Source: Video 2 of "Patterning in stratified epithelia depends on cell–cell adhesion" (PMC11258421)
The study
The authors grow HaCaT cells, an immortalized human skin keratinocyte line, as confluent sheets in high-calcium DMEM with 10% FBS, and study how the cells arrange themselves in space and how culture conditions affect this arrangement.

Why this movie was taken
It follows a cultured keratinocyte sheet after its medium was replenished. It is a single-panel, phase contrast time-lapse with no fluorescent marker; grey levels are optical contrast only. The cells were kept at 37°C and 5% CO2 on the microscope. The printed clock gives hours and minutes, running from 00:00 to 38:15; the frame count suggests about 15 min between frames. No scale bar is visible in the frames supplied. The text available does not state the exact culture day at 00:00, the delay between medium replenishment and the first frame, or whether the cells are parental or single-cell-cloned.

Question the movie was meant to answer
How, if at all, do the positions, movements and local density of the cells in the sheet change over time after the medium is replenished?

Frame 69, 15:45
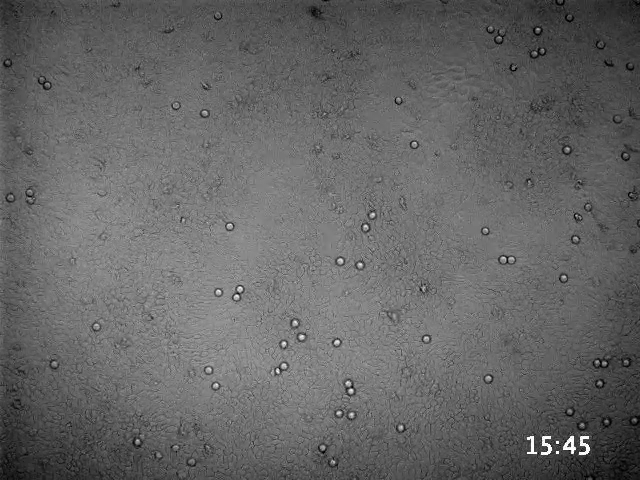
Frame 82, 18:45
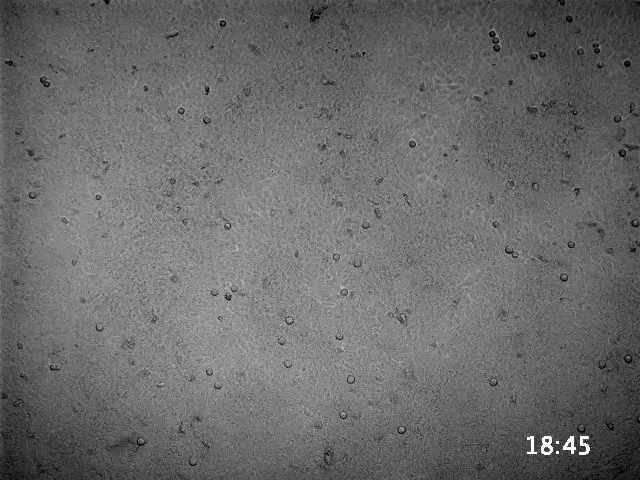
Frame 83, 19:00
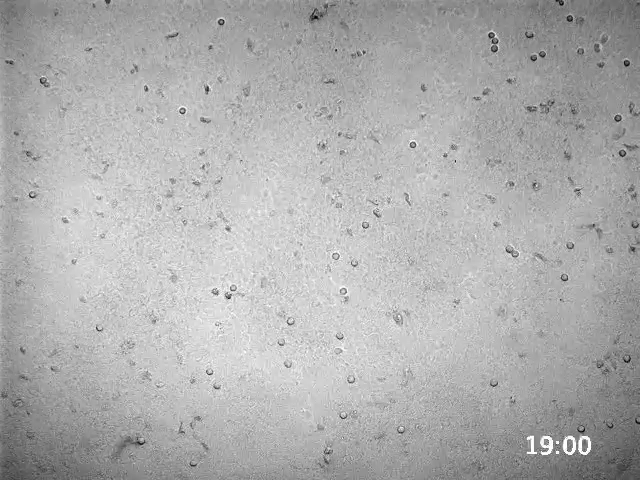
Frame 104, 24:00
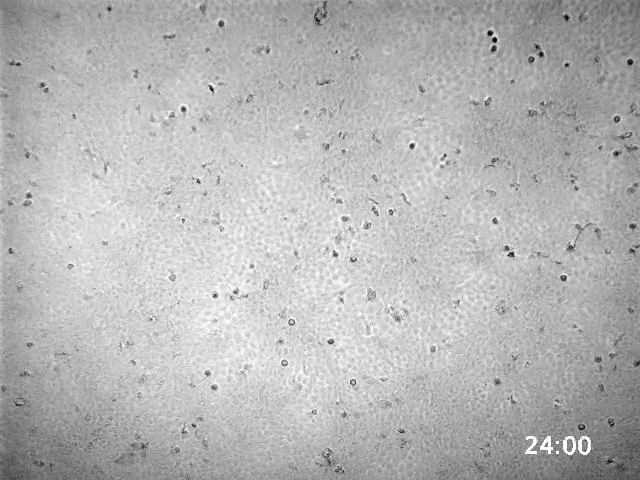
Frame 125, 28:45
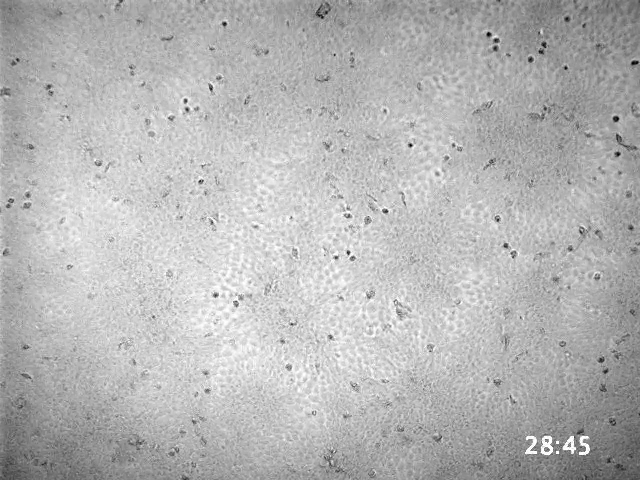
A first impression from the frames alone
Erased islands return at their original addresses. Seen: compact islands present at 00:00 are reduced to traces by about 09:00-10:45. Finely packed patches then reappear from about 12:30, and clearly from 24:00, on most of the same sites. A purely dynamic instability starting from an even sheet would be expected to place new islands elsewhere. Inference: something outlasts the loss of visible density, such as deposited matrix, substrate differences, stable differences between cells, or a residual density difference below phase-contrast visibility. The movie cannot separate these.

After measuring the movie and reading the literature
Skin-cell islands fade, then sharpen in place
In two fields of skin cells given fresh serum, crowded islands spread and faded but left a measurable trace, and 13 of 16 later regained most of their darkness near the same spots; what fixes the spots was not tested.

What could not be tested comes first: nuclear density at the nadir, matrix marks and cell state are not visible in phase contrast, so the cause of site reuse is inferred.

When serum-containing medium is replaced, dense islands in a HaCaT sheet relax outward and later return. They do return to their addresses. The 00:00 and 38:15 island maps match at r=0.84, shifted copies never exceed 0.42, and 7 of 8 islands have a late island within 28 px with at least 68% of the starting darkness. A second serum-fed field, half of Video 4, repeats it less well: r=0.62 against a null maximum of 0.31, with 6 of 8 islands regaining 60% or more and two only about a quarter. Altogether 13 of 16 islands in two fields. Shared camera shading is unlikely, because separate fields do not share the pattern.

"Erased" is too strong. The brightness map never falls below r=0.73 with the start, and around 10 h 7 of 8 islands keep about half their darkness or more. The authors' Fig S4B still circles four islands at 8 h and at 16 h. Against this, edge contrast and texture frequency both reach chance near 11-12 h, so the residue rests on brightness, which mixes density with height. Exposure and focus changes near frame 83 also blur the timing; before them only 4 of 8 islands clearly re-darken.

Flow analysis, accurate on synthetic dilation, shows islands diverging for 7.5 h. Convergence is significant in only two of eight later windows. All six tracer rings end smaller than their peak, and centres move no more than about 16 px. Long tracing is unvalidated beyond about 6 h. Patches seem to stay put, but individual cells were not followed.

The first reader argued that a purely dynamic instability would put islands elsewhere. That holds only from an even sheet. In a re-coded version of the paper's adhesion model, with my parameters and one seed, fading the pattern to 10-35% and restoring adhesion brought islands back at r=0.87-0.92, and matched the movie's partial correlation. A first parameter set formed no pattern. In Video 1, where islands first form, early maps predict the end only weakly, though slightly above chance.

The paper says the areas reform and pictures it without measuring where. Related HaCaT serum papers describe sheet-wide flow, and footprint memory is known for isolated cells. I judge this real in two fields and probably ordinary: incomplete fading, then regrowth in place. Prolonging serum until nuclear density is even, then starving again, would decide it.

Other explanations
1. Deposited matrix or footprint marks old sites (about 10%). For: isolated epithelial cells leave footprints (PMC8257581); start predicts end beyond the nadir map (partial r=0.61). Against: the model needs no such memory. Not tested in the movie.
2. Stable differences between cells that stay in place, such as junction or differentiation state (about 13%). For: cell patches stay roughly in place. Against: single-cell clones also pattern, which excludes only starting genetic heterogeneity. Not separable here from the favoured account.
3. Fixed optical shading or dish marks (about 4%). Against: no cross-field correlation and island darkness falls by up to 80% and recovers. Marks on one dish are not excluded by the cross-field test.
4. Fresh nucleation at random places from an even sheet (about 3%). Against: shift nulls in two fields. In Video 1, first patterning, early maps predict the end only weakly (r 0.19-0.29 in the first 10 h, null95 0.16-0.19). These are still just above chance, so a faint early bias or fixed shading exists there too.

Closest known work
Nearest: PMC11258421 (source, opened): same dissolve-and-reform cycle, same field in Fig S4B. Left as new: measured site reuse (r=0.84 and 0.62), the residue at the nadir, and the model check that a residue suffices.
PMC6131553 (opened): HaCaT sheets restimulated with serum migrate sheet-wide; passages read describe no island return.
PMC9371707 (opened): restimulated quiescent HaCaT sheets flow toward the well centre over millimetres; no island return in passages read.
PMC8257581 (opened): MDCK, Caco2 and some RPE1 cells follow their own footprints; isolated cells on patterned surfaces.
PMC3341393 (abstract only): keratinocytes deposit laminin-332 in patterns.
Six searches found no paper on density islands reforming in place.

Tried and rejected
Brightness without proper flattening: edge vignette inflated correlations; replaced in a check. Texture frequency: weak and focus-dependent; edge contrast: inverts with focus, and both reach chance at the nadir. Cell peak-count: failed its positive control. A check printed nothing and was rerun as a check. First model run formed no pattern and gave r near 0; replaced by a check with saturation 4, lower noise and higher adhesion. Partial correlation as proof of hidden memory: rejected, since the memoryless model matches it. Video 3 texture: null too wide (null95 0.64-0.77) to be informative.

